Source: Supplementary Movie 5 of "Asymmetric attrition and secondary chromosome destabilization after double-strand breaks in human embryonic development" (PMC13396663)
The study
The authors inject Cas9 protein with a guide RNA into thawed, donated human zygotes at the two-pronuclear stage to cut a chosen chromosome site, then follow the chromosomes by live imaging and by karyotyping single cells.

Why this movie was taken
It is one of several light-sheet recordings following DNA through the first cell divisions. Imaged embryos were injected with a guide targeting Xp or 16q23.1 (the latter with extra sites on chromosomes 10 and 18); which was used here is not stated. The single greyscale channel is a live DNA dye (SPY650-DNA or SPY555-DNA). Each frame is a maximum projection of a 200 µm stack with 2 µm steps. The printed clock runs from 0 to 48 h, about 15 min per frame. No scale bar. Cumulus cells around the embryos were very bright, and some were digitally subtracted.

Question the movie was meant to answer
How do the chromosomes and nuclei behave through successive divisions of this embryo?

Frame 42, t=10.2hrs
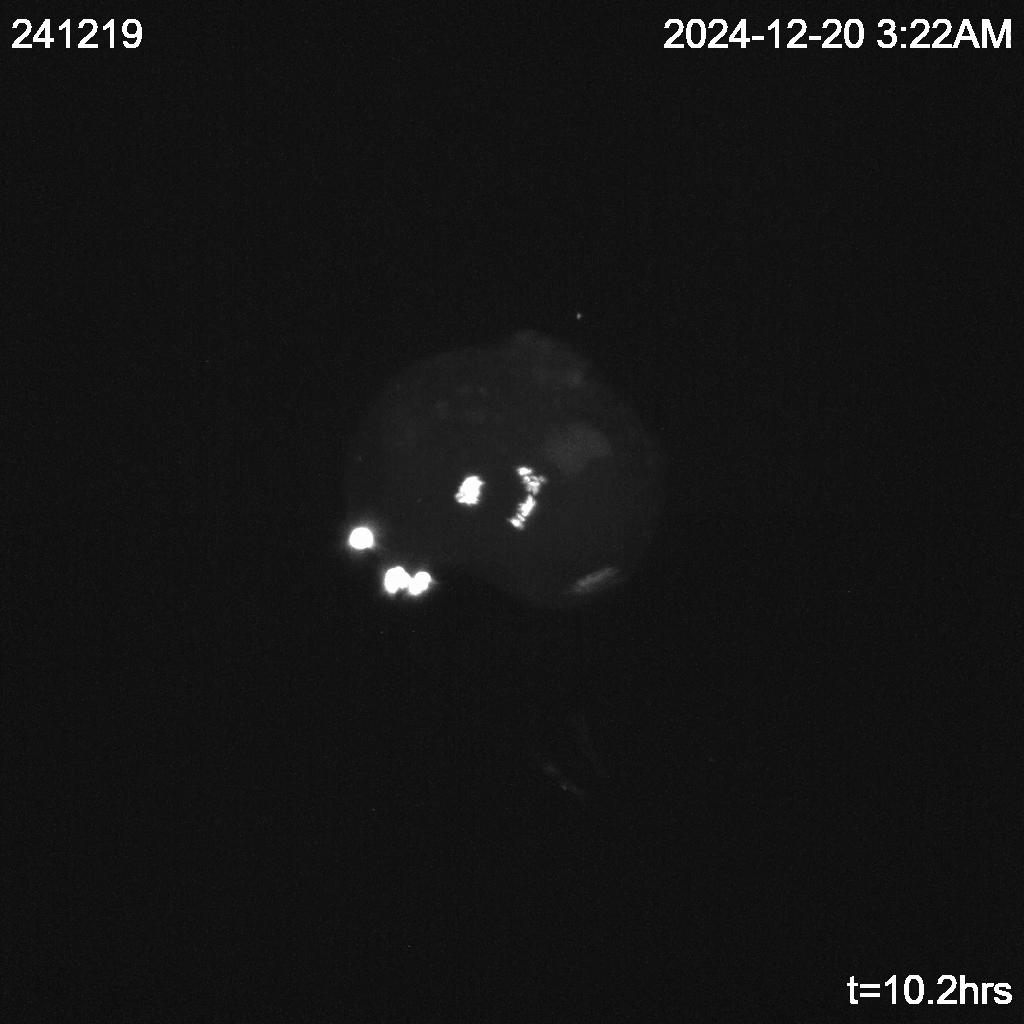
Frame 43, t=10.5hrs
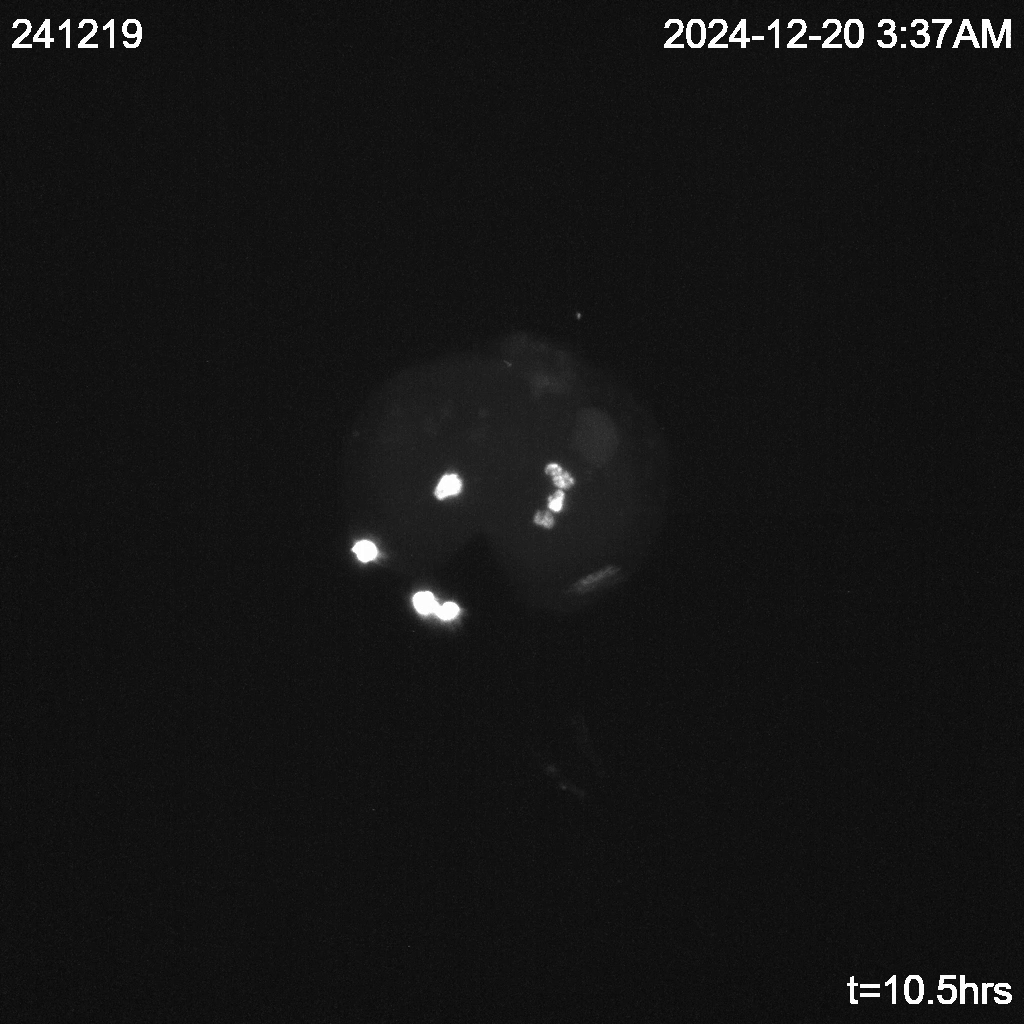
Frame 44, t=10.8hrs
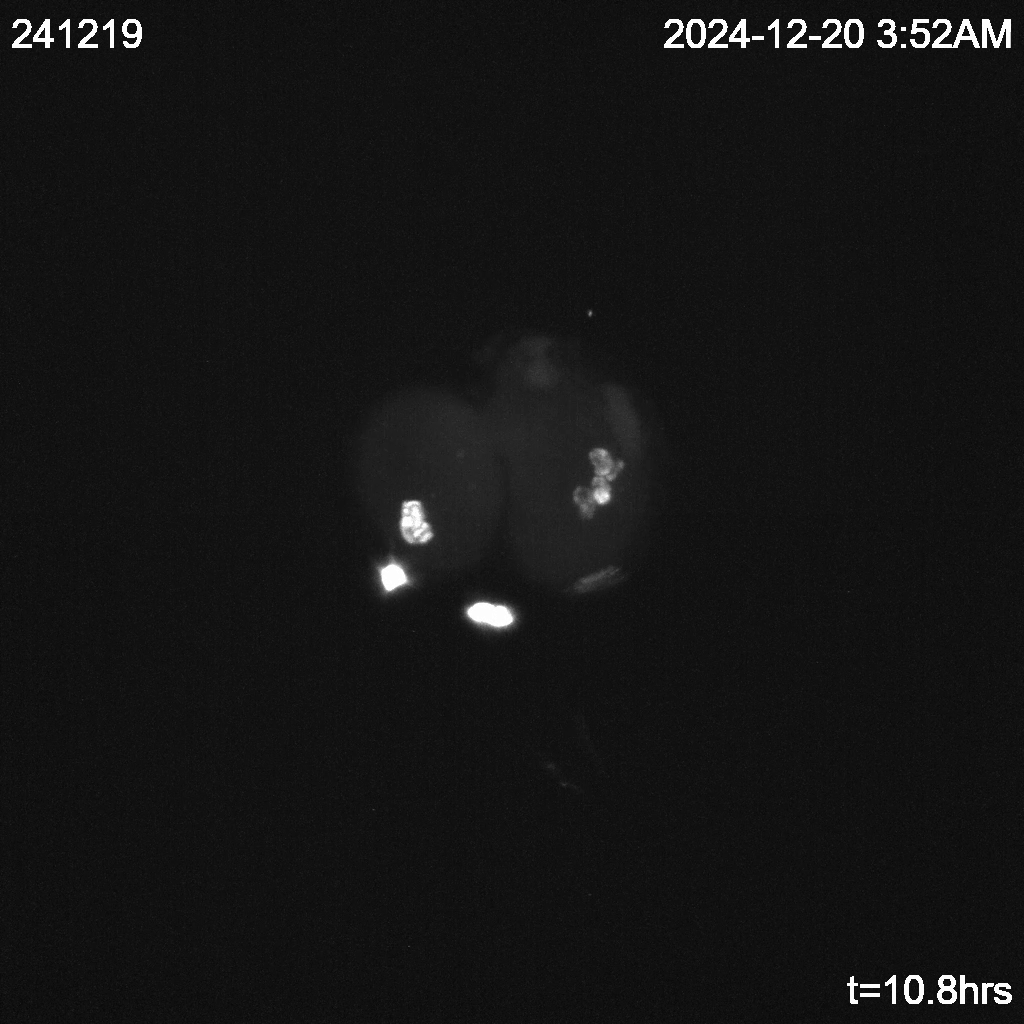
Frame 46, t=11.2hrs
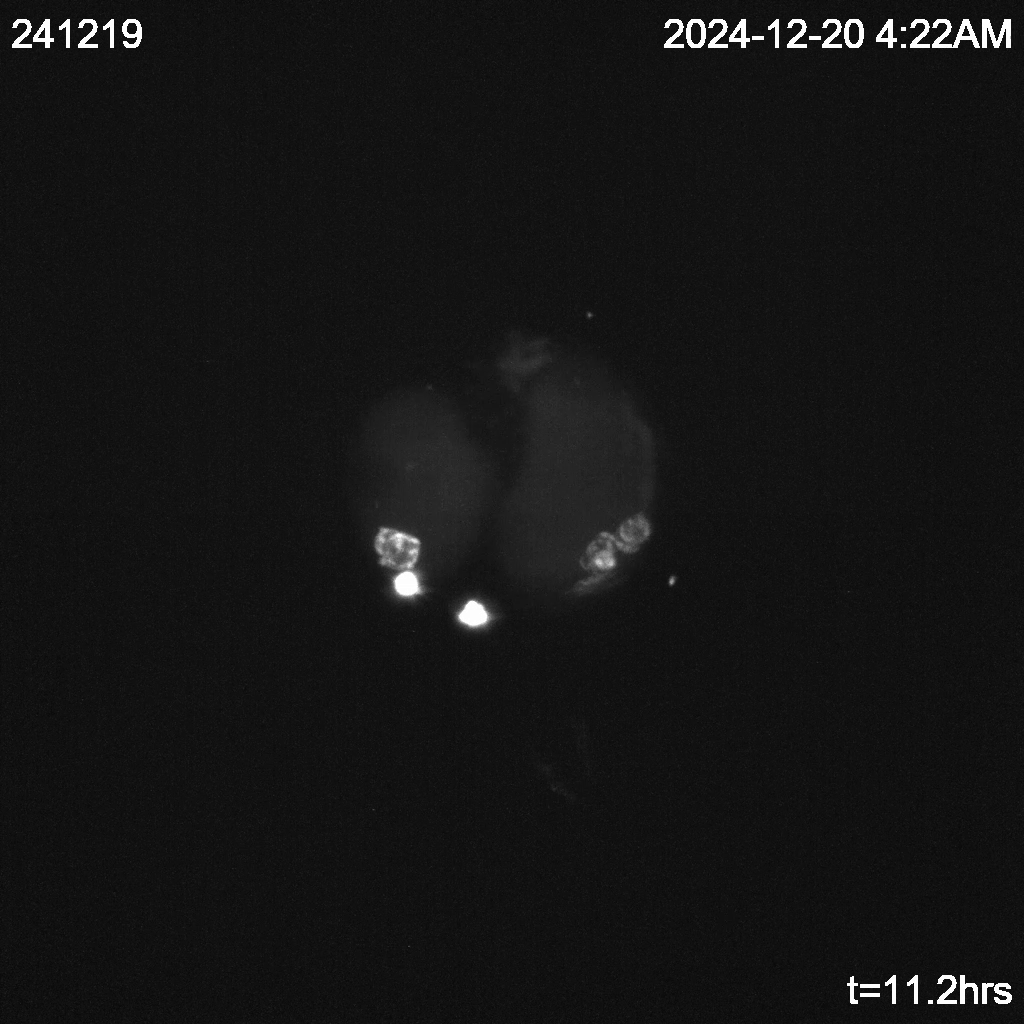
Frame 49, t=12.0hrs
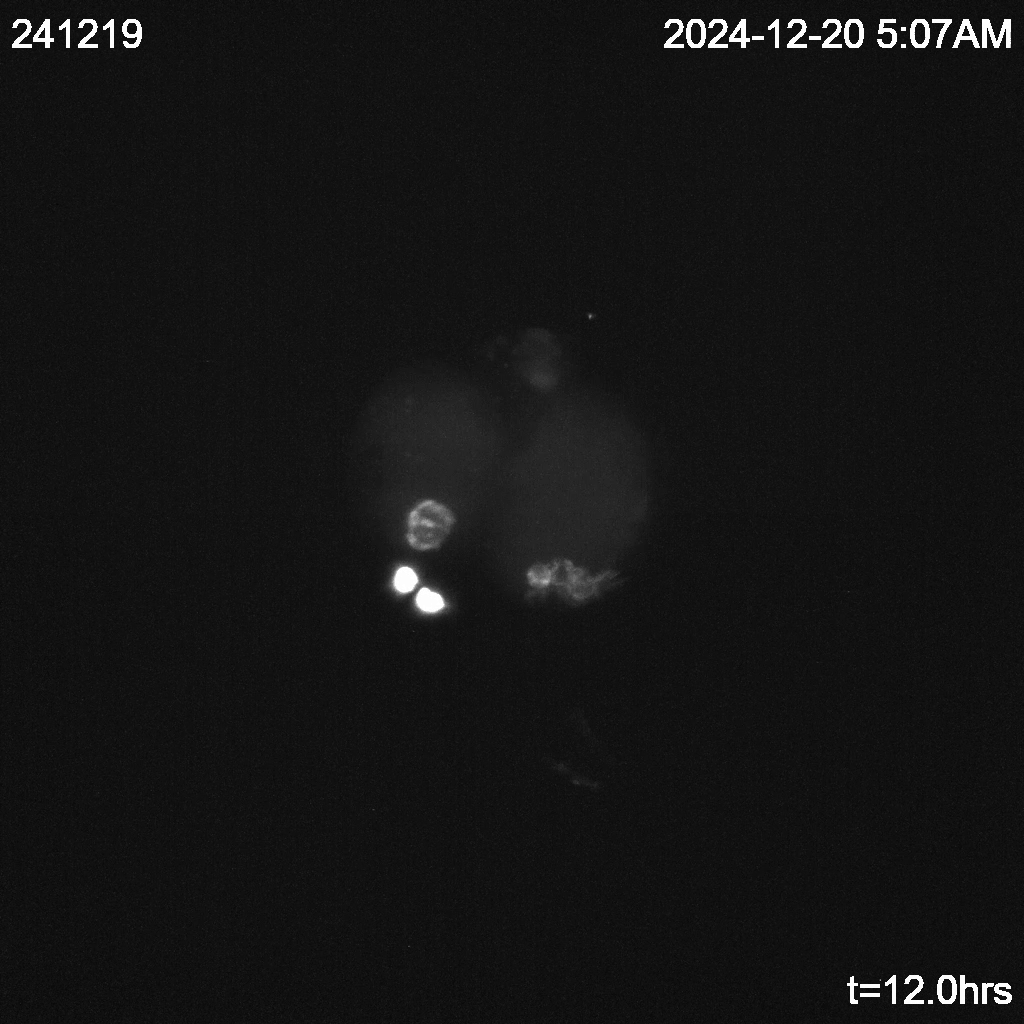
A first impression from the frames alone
Sister sets of one anaphase differ in packing and then in nuclear number. At 10.2-10.5 h one set is compact while the other is long, with a narrow waist, and resolves into lumps. By 15-18 h the compact set has become one nucleus and the stretched set at least four rimmed bodies. The packing difference exists before rims form, so a pole that is split or poorly focused on one side is a plausible upstream cause, and nuclear assembly may only record it. The larger-looking blastomere receives the stretched set, so spindle position or cell size could also matter. Unfocused poles have been linked to multinucleation in uncut human zygotes (work cited in the notes); whether a Cas9 cut contributes is unknown.

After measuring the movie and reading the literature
One stretched chromosome set makes several nuclei
In the first division of one human embryo, one half of the separated chromosomes bunched tightly and became one nucleus, while the other half splayed out within 15 minutes, broke into clumps and became at least four small nuclei.

Limits first: this is one anaphase, in projection, with no spindle marker; the pole explanation cannot be tested here, and the wider rule that set width predicts nuclear number failed when I checked it.

The observation itself is real. The chromosomes align on one plate and part at about 10.0 h as two parallel sister sets of nearly equal length (ratio 1.08-1.29). One frame, 15 min, later the left set is a compact block and the right is about 1.8-2 times as long, with a waist and two halves tilted 71 degrees apart. By 10.5 h it is three lumps, and rims follow. By 15-18 h the left daughter has one nucleus and the right at least four rimmed bodies by eye.

Among readable first anaphases this happens in 1 of 5 (1 of 10 sister sets). The other 8 sets, in Movies 1, 3, 4 and control 6, stay single masses and none gives four nuclei. But long unbroken sets in Movies 3 and 4 gave single main nuclei, and compact sets in Movies 1 and 6 gave two-lobed or two-bodied ones. The compact set here was also two-lobed before it formed one outline. At this embryo's second division, the right cell's scattered sets make many nuclei, whereas the left cell's upper set looks like one lobed mass and still gives several. So breakage of the set into clumps, not its width, is what marks this case, and lobes can also arise later.

The poleward bulge and diverging halves favour a split or defocused right pole; this is inference. Incomplete union of the parental genomes overlaps with it, and dim round bodies beside the set are an obstruction rival. The right cell is larger in projection (1.20-1.29), which one embryo cannot interpret. A Cas9 cut is a poor sole cause, since a broken chromosome lags rather than splaying the whole set; its contribution cannot be told.

The paper reports this embryo in Movie 5 and Supplementary Fig. 6F as multinucleation from chaotic first and second divisions, with all cells aneuploid, but not the sister difference. One-sided pole defocusing leading to multinucleation in one or both daughters is published in uncut human zygotes (PMC11199590), and one-cell nuclear errors are a recognised clinical class. What is left is one clear example of a known kind. The test is 3D set shape against nuclear number per daughter, with pole markers, in many embryos.

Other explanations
1. Parental genomes not united on one side (dual-spindle type). For: two pronuclear masses lie side by side before the plate; two halves on the right, two lobes on the left at frame 45; two-bodied nuclei in Movies 1 and 6. Against: one plate at metaphase, three lumps by frame 43. 0.25; overlaps with the split pole.
2. Mechanical obstruction: dim round bodies of unknown nature lie on the right-pole side and adjoin the top of the right set at frames 41-42. For: same side, same moment. Against: above the set, not at the waist; depth lost in projection. 0.1.
3. Cas9 breakage. For: the paper reports chromosome breakages in this embryo. Against: a broken chromosome gives a laggard or fragment, not splaying of a whole set; no clear lagging mass at frames 42-43; 6 sets in Movies 1, 3 and 4 stay single masses. Sole cause 0.05; contribution cannot be told.
4. Larger cell or off-centre spindle. For: right cell 1.20-1.29 times larger in projection. Against: n=1. Sole cause 0.05.
5. Viewing angle, blur or saturation. Against: both sets edge-on one frame earlier; ratio holds over six thresholds; separate rims persist for hours. Below 0.05.
6. Nuclear assembly failure alone. For: two-lobed nuclei from compact sets elsewhere. Against: here clumping precedes rims. 0.07.

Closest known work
Nearest, PMC11199590 (opened in part): live DNA and tubulin imaging of human zygotes; low-aspect-ratio spindles and one- or two-sided pole defocusing precede multinucleation 'in either or both' cells. Same: one-sided defect in a bipolar first mitosis, multinuclear two-cell embryo, similar dye. Different: poles seen directly, uncut; no passage read matches each sister set's shape to its own daughter's nuclei (its figures and movies could not be opened). Many multinuclei resolve at its second mitosis, unlike here. Left as new: one worked example of the sister-by-sister match.
PMC9643329 (opened): multipolar segregation and laggards in human first mitosis; 24% of two-cell blastomeres in clinical embryos have variant nuclei. Different: no sister-shape comparison in passages read.
PMC13490168 (opened): two-cell nuclear errors scored by one or both cells affected, so one-cell error is a recognised class.
Abstracts only: PMC11805727 (nuclear errors in 47.1% of two-cell embryos), PMC8563290 and PMC9528162 (dual spindles, multipolar division in cattle).

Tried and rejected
Set width or aspect as a general predictor of nuclear number: rejected on 10 first-division sets. Solidity as a cross-movie measure: not usable for Movie 6, whose ring-shaped end-on sets score 0.57-0.65 without being fragmented. Automatic ring counting: rejected, false rings. Comparing DNA content of sisters: saturation and projection. Movie 2: nearly black. Repeated frames: none in 36-51. Threshold artefact: ratio stable over six thresholds. A single nucleus protecting the lineage: left daughter's own division is abnormal.

